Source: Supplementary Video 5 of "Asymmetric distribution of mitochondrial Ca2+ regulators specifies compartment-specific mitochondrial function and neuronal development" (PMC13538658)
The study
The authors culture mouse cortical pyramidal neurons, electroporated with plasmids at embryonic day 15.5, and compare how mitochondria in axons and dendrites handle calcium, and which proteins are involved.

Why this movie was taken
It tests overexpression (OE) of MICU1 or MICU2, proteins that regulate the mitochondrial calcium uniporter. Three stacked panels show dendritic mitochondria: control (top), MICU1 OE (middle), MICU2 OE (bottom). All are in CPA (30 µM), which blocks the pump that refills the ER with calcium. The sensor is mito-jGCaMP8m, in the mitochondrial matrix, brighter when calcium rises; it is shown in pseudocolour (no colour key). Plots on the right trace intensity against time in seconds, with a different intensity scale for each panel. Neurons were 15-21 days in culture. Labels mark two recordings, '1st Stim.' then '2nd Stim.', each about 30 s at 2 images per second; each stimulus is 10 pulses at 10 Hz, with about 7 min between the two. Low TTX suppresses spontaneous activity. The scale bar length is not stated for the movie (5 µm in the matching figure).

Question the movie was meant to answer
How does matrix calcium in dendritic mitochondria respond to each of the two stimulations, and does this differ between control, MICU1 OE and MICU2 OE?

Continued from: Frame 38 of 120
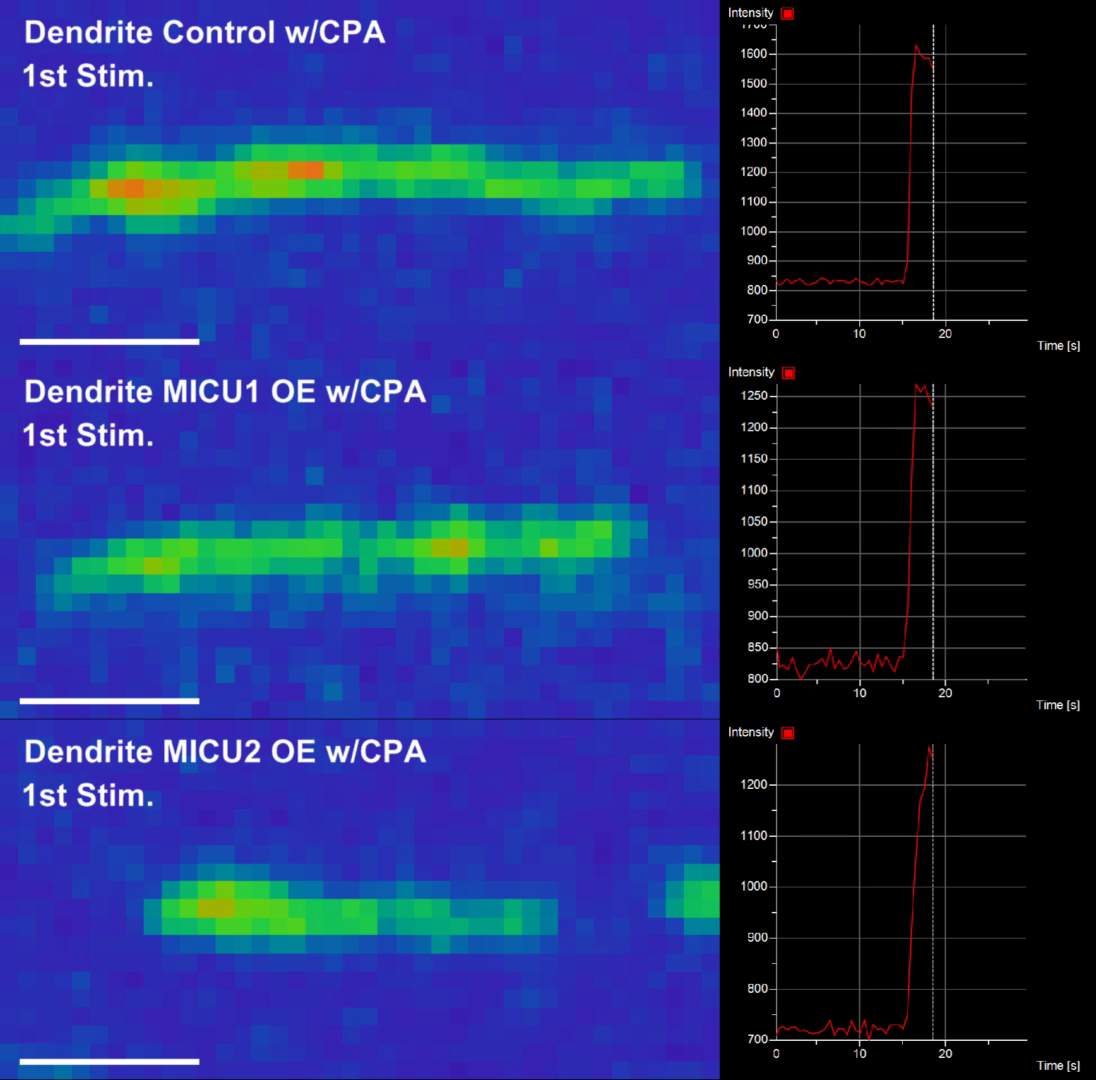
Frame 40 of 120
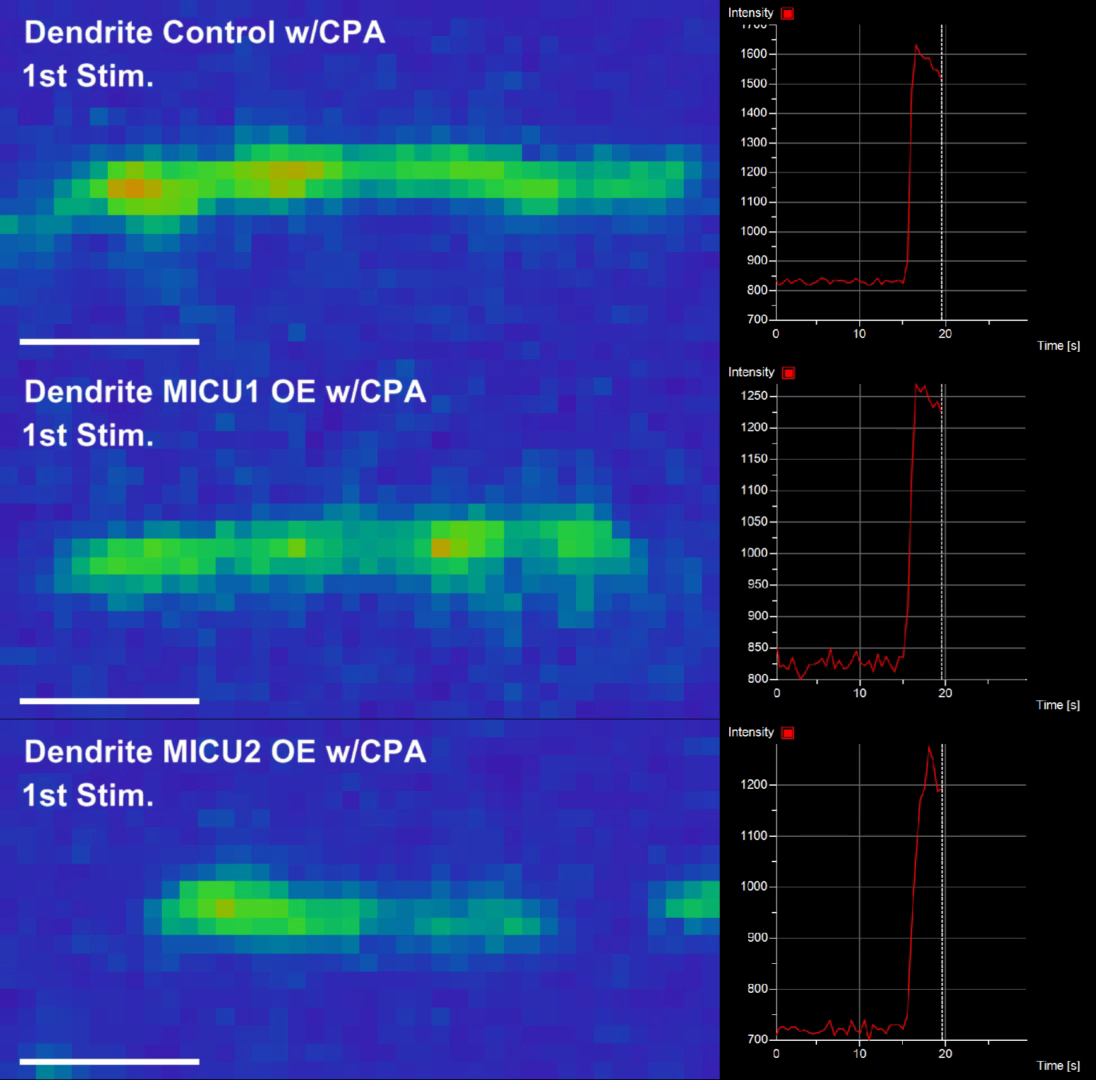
All three dendrites now appear to have passed from net uptake to net matrix calcium export, with uniporter entry probably falling as the cytosol clears. In control, mito-jGCaMP8m keeps sliding to about 1520 by 19.5 s, a loss of roughly 14% of its rise in 3 s, so slow clearance is now convincing. One tapering end of its mitochondria fades ahead of the rest, losing about half of its rise while the neighbouring stretch keeps most of its own. That piece may export faster, or it may be bending out of focus. MICU1 OE mitochondria sit near 1230, about a tenth below peak and little changed over this interval.

MICU2 OE mitochondria fall fastest, from about 1275 at 18 s to 1190 at 19 s, then hold. The dim extension and the main segment fade by the same fraction, so they seem to share one clearance rate. This drop argues against the generally weaker export I suggested earlier. Because the signal has only returned to roughly its 17.5 s level, the late peak may be a brief excursion, from local calcium, focus or noise, on top of a plateau, so it is weak evidence for prolonged entry with extra MICU2.

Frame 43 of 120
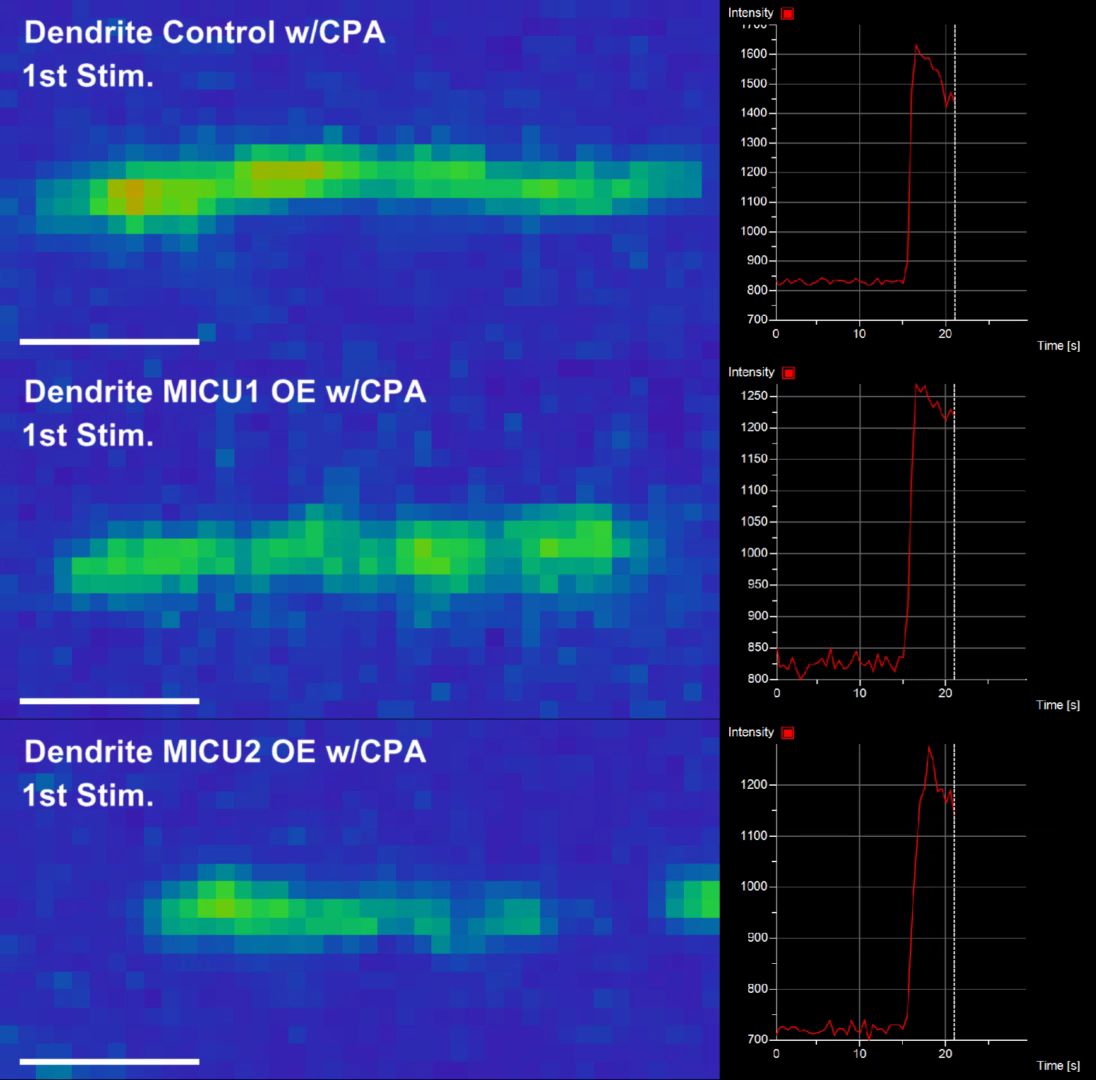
Net calcium export continues in the control mitochondria and is now clearer, while the MICU1 OE mitochondria hold most of their load. Control mito-jGCaMP8m drops to about 1425 at 20 s and sits near 1430 at 21 s, so about a quarter of its rise is gone 4.5 s after the peak. Its tapering end has lost more than half of its rise and the neighbouring stretch only about a fifth, so part of the control fall may be local. MICU1 OE stays near 1220, having lost only about a tenth. Extra MICU1 might sustain some residual uniporter entry, but a larger matrix load in control could also drive faster export, and the sensor is not linear with calcium.

MICU2 OE mitochondria ease down from about 1190 to 1155, roughly where they stood at 17 s, which fits slow clearance once the brief late peak is set aside. The main segment and the dim extension again dim by similar small amounts. All three matrices remain far above rest, so recovery will take much longer than loading did.

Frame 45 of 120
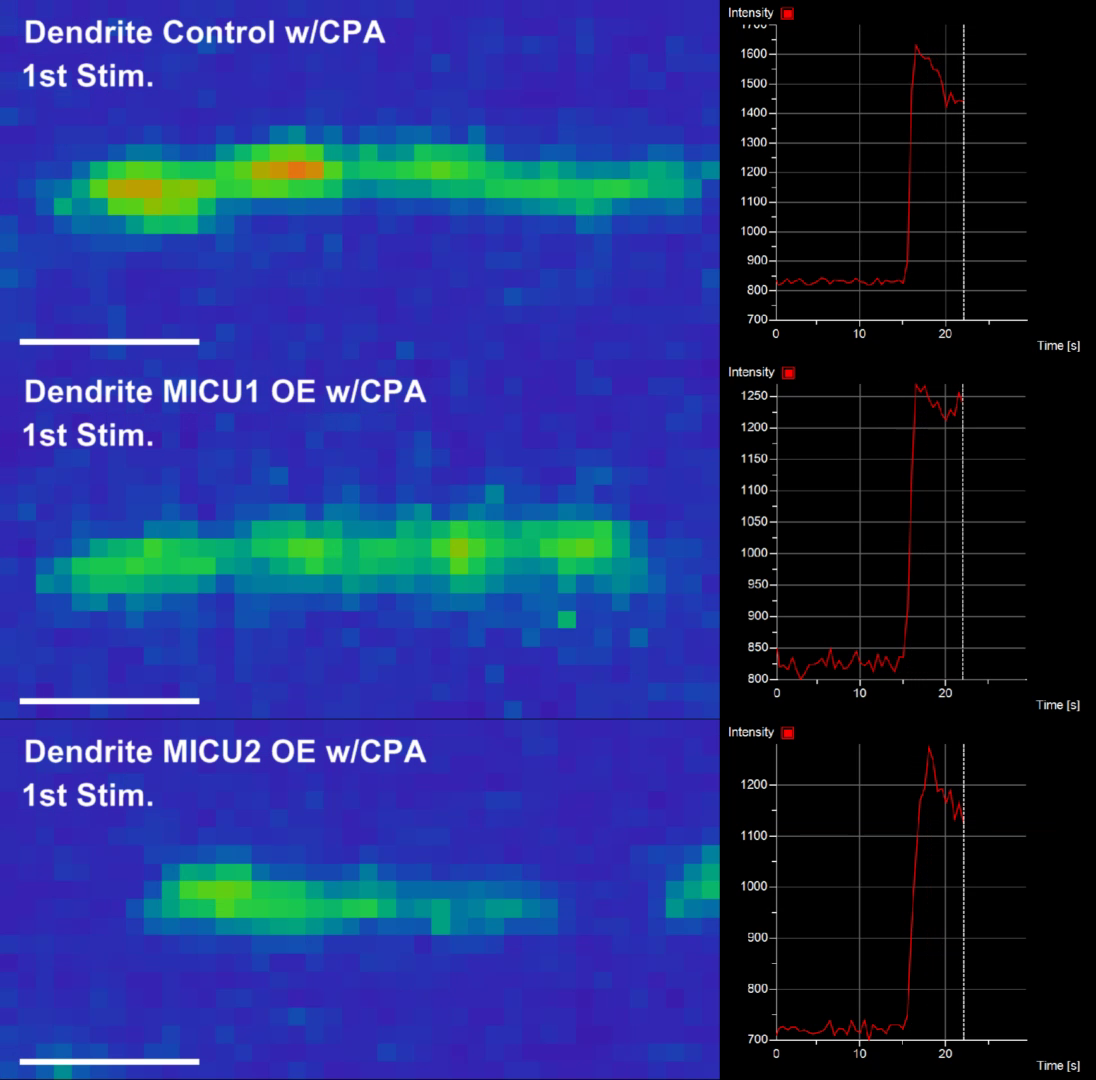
Matrix calcium in the MICU1 OE mitochondria is holding on a plateau, with influx and export probably close to balance, while the MICU2 OE mitochondria still drift downward and control pauses. By 21.5 s MICU1 OE mito-jGCaMP8m is back near 1255, close to its 1270 peak, before slipping to about 1240. That swing is no larger than its resting noise, so it is not a second uptake event, but it does undo my earlier statement that all three dendrites had moved to net export: clearance with MICU1 OE is not yet shown.

Control mitochondria stay near 1440, so their clearance proceeds unevenly, or noise masks it over 1 s. MICU2 OE mitochondria fluctuate between about 1130 and 1165, having lost roughly a quarter of their rise, as control has. Extra MICU1 could prolong residual uniporter entry, but its smaller calcium load or slow calcium release from matrix buffers could also sustain the signal.

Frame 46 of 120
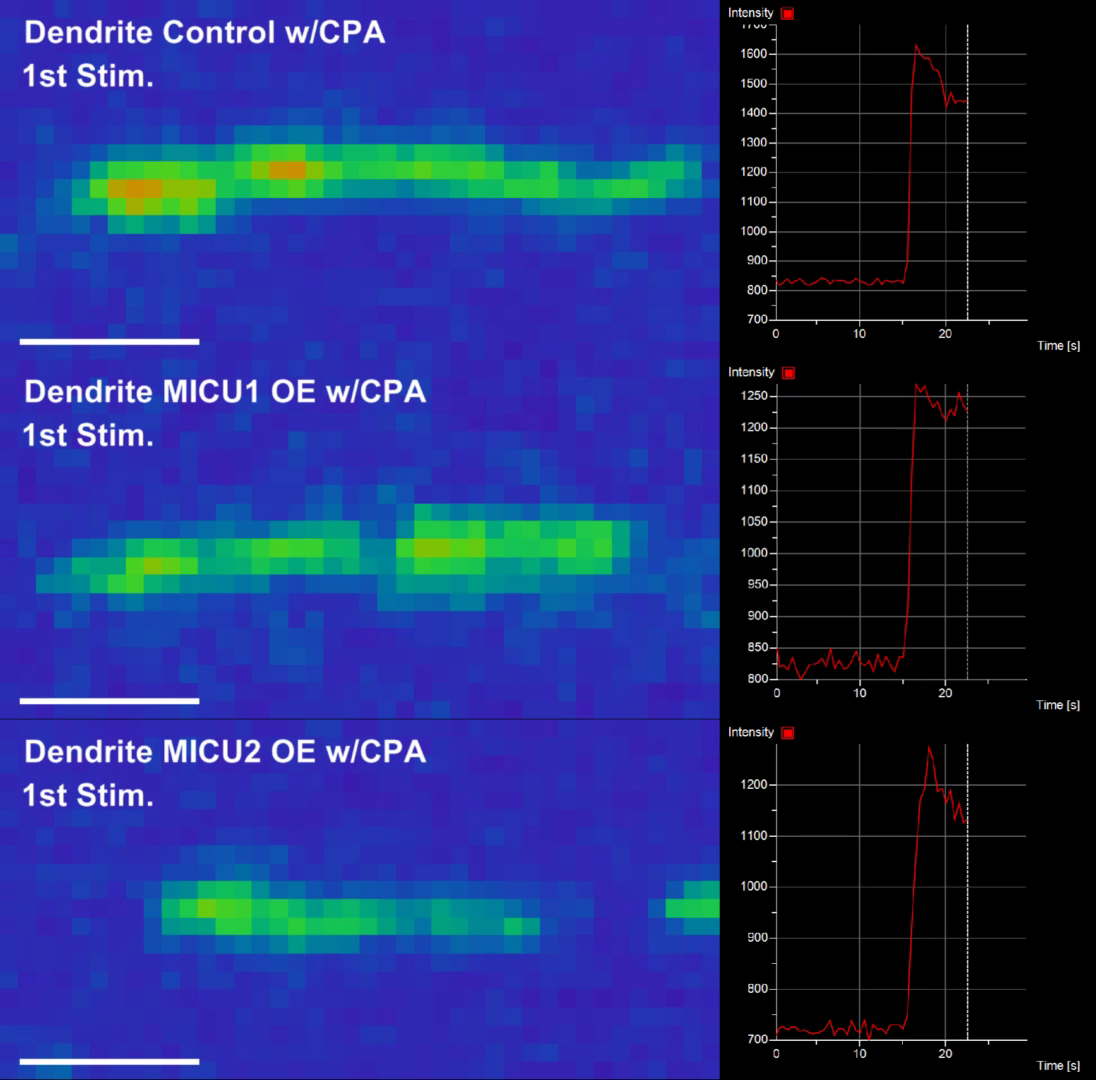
Matrix calcium barely changes in any of the three dendrites over this half second, so export is only just outpacing any remaining entry, or matching it. Control mito-jGCaMP8m stays near 1440, extending its pause to about 1.5 s. This pause could reflect calcium coming off matrix buffers while the exchangers remove it. MICU2 OE mitochondria stay near 1130, with about a quarter of their rise lost.

MICU1 OE mitochondria slip to about 1230, undoing the brief upswing near 21.5 s. That supports reading the upswing as noise, and leaves them about a tenth below peak, with slow clearance still unproven.

A dim gap now interrupts the MICU1 OE mitochondria, where signal was continuous half a second ago. It may be a boundary between neighbouring mitochondria, but a single dim sample does not show fission or local calcium release.

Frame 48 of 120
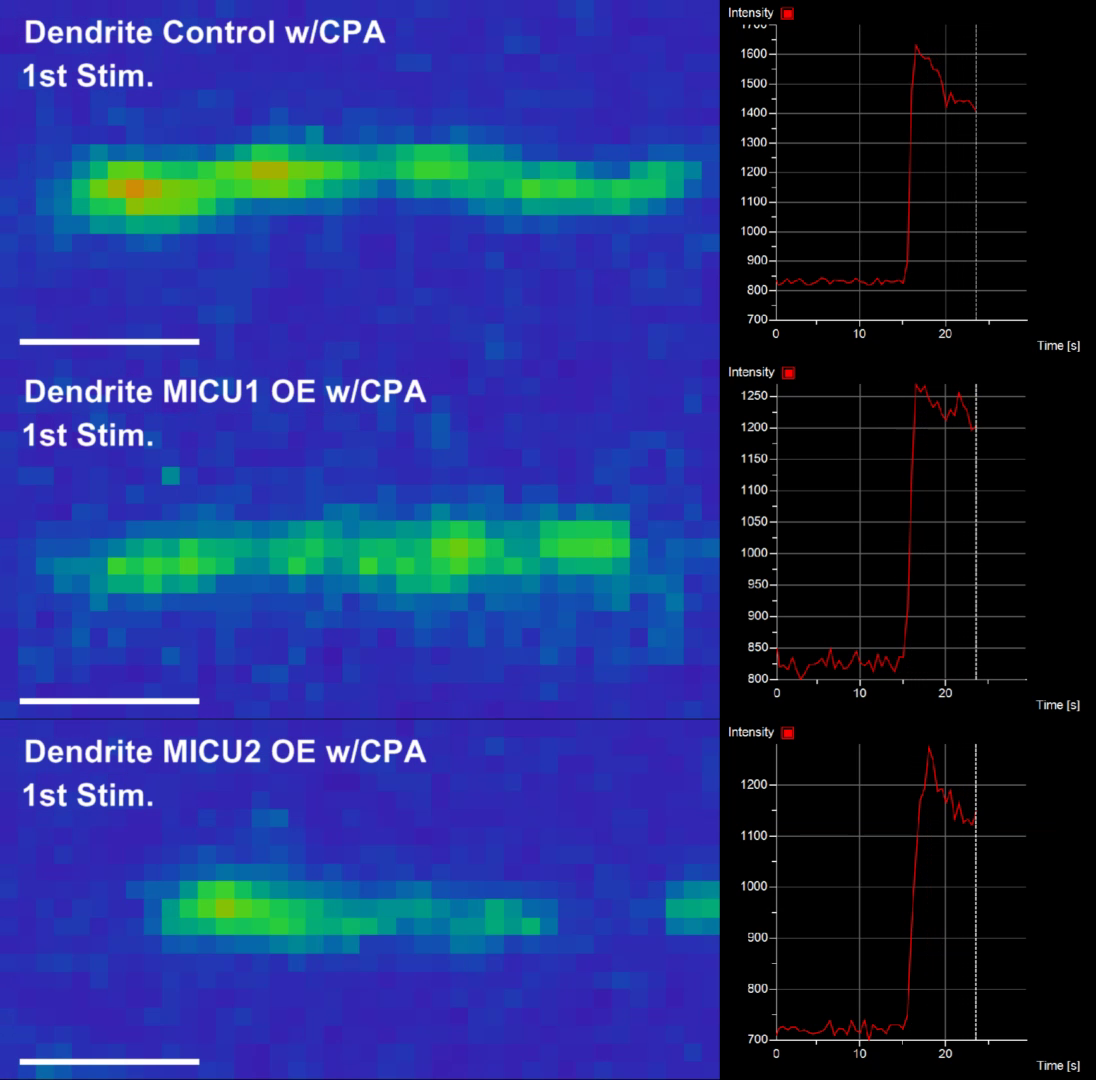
Matrix calcium in the MICU1 OE mitochondria has probably begun a net decline, with export now edging ahead of any residual entry. Mito-jGCaMP8m falls from about 1230 to near 1200 by 23.5 s, the lowest level since the peak, and the brightest stretches dim. Roughly a sixth of the rise is now lost. The step is still within resting noise, but the overall fall from 1270 is not, so the plateau I described near 21.5 s looks more like slow, noisy clearance. That weakens the idea that extra MICU1 keeps entry fully matched to export.

Control mitochondria slip from about 1440 to 1410, perhaps ending their pause, while MICU2 OE holds near 1130 to 1145. Each has lost about a quarter of its rise, so extra MICU2 gives no obvious difference in the fraction cleared so far.

The gap in the MICU1 OE mitochondria partly fills in again. The same stretch has been dimmer than its neighbours since the response began, so it is probably a thinner region or a boundary between mitochondria, deepened for one sample by noise, not fission.

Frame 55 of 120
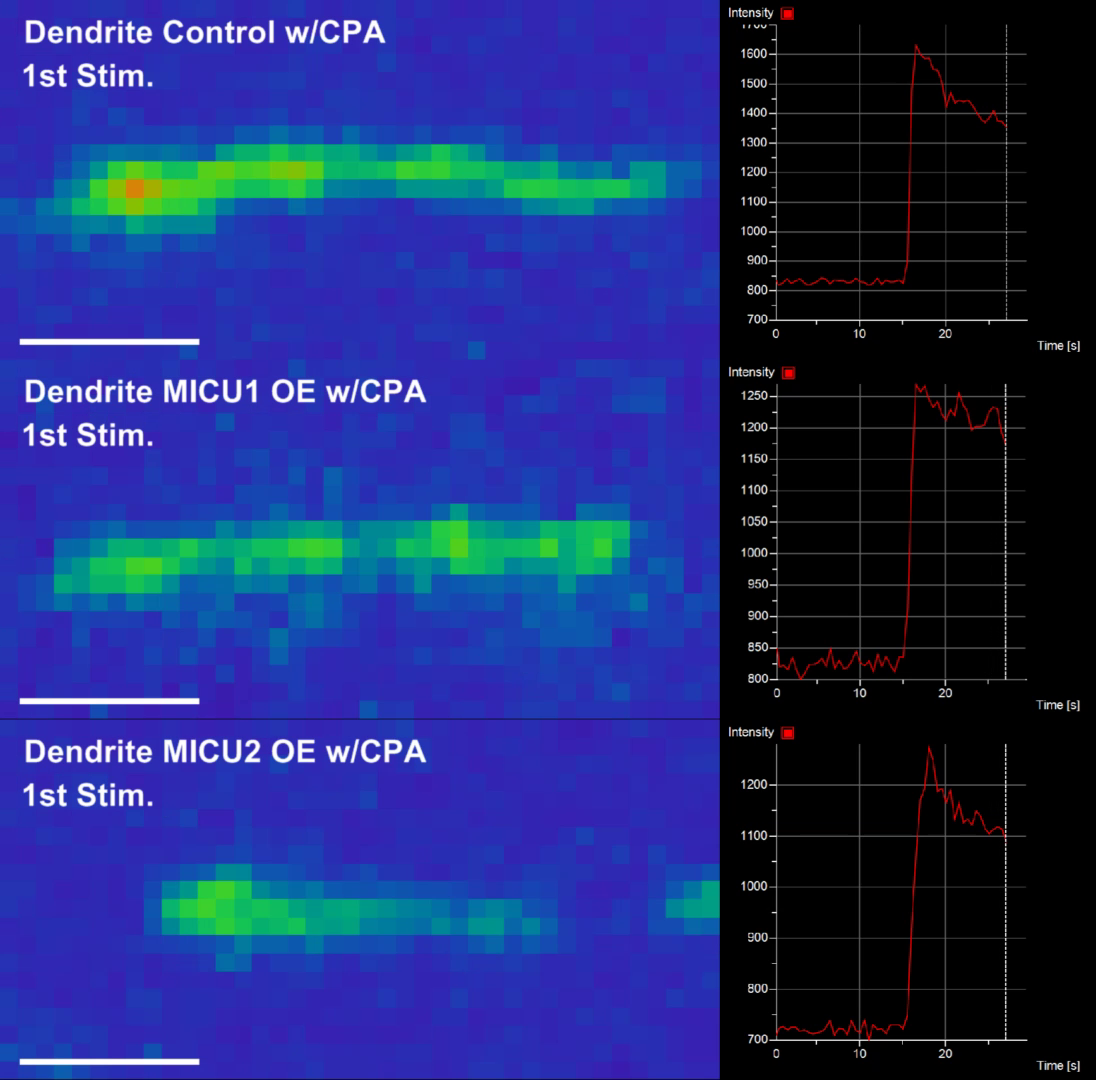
Export is slowly winning in all three dendrites, and the net decline with MICU1 OE is now more convincing. Its mito-jGCaMP8m signal swings back to about 1230 near 26 s, then falls to about 1175 at 27 s, a new low since the peak. About a fifth of the rise is gone, so the earlier plateau was probably slow clearance blurred by noise.

Control mitochondria end their pause and reach about 1355, and MICU2 OE about 1095, each having lost about a third of its rise. The MICU2 OE fraction is inflated by its brief late peak, so these fractions do not show that either protein changes export.

Control lost about 200 units in the first 3.5 s after its peak but only about 70 in the next 7 s. Falling exchanger drive as matrix calcium drops, or calcium returning from phosphate buffers, could explain this slowing, and the early fading of its tapering end may have steepened the first phase. That end has now lost most of its rise, whereas most of the remaining control stretches have lost about a quarter. All three matrices remain well above rest, so full recovery before this recording ends is unlikely.

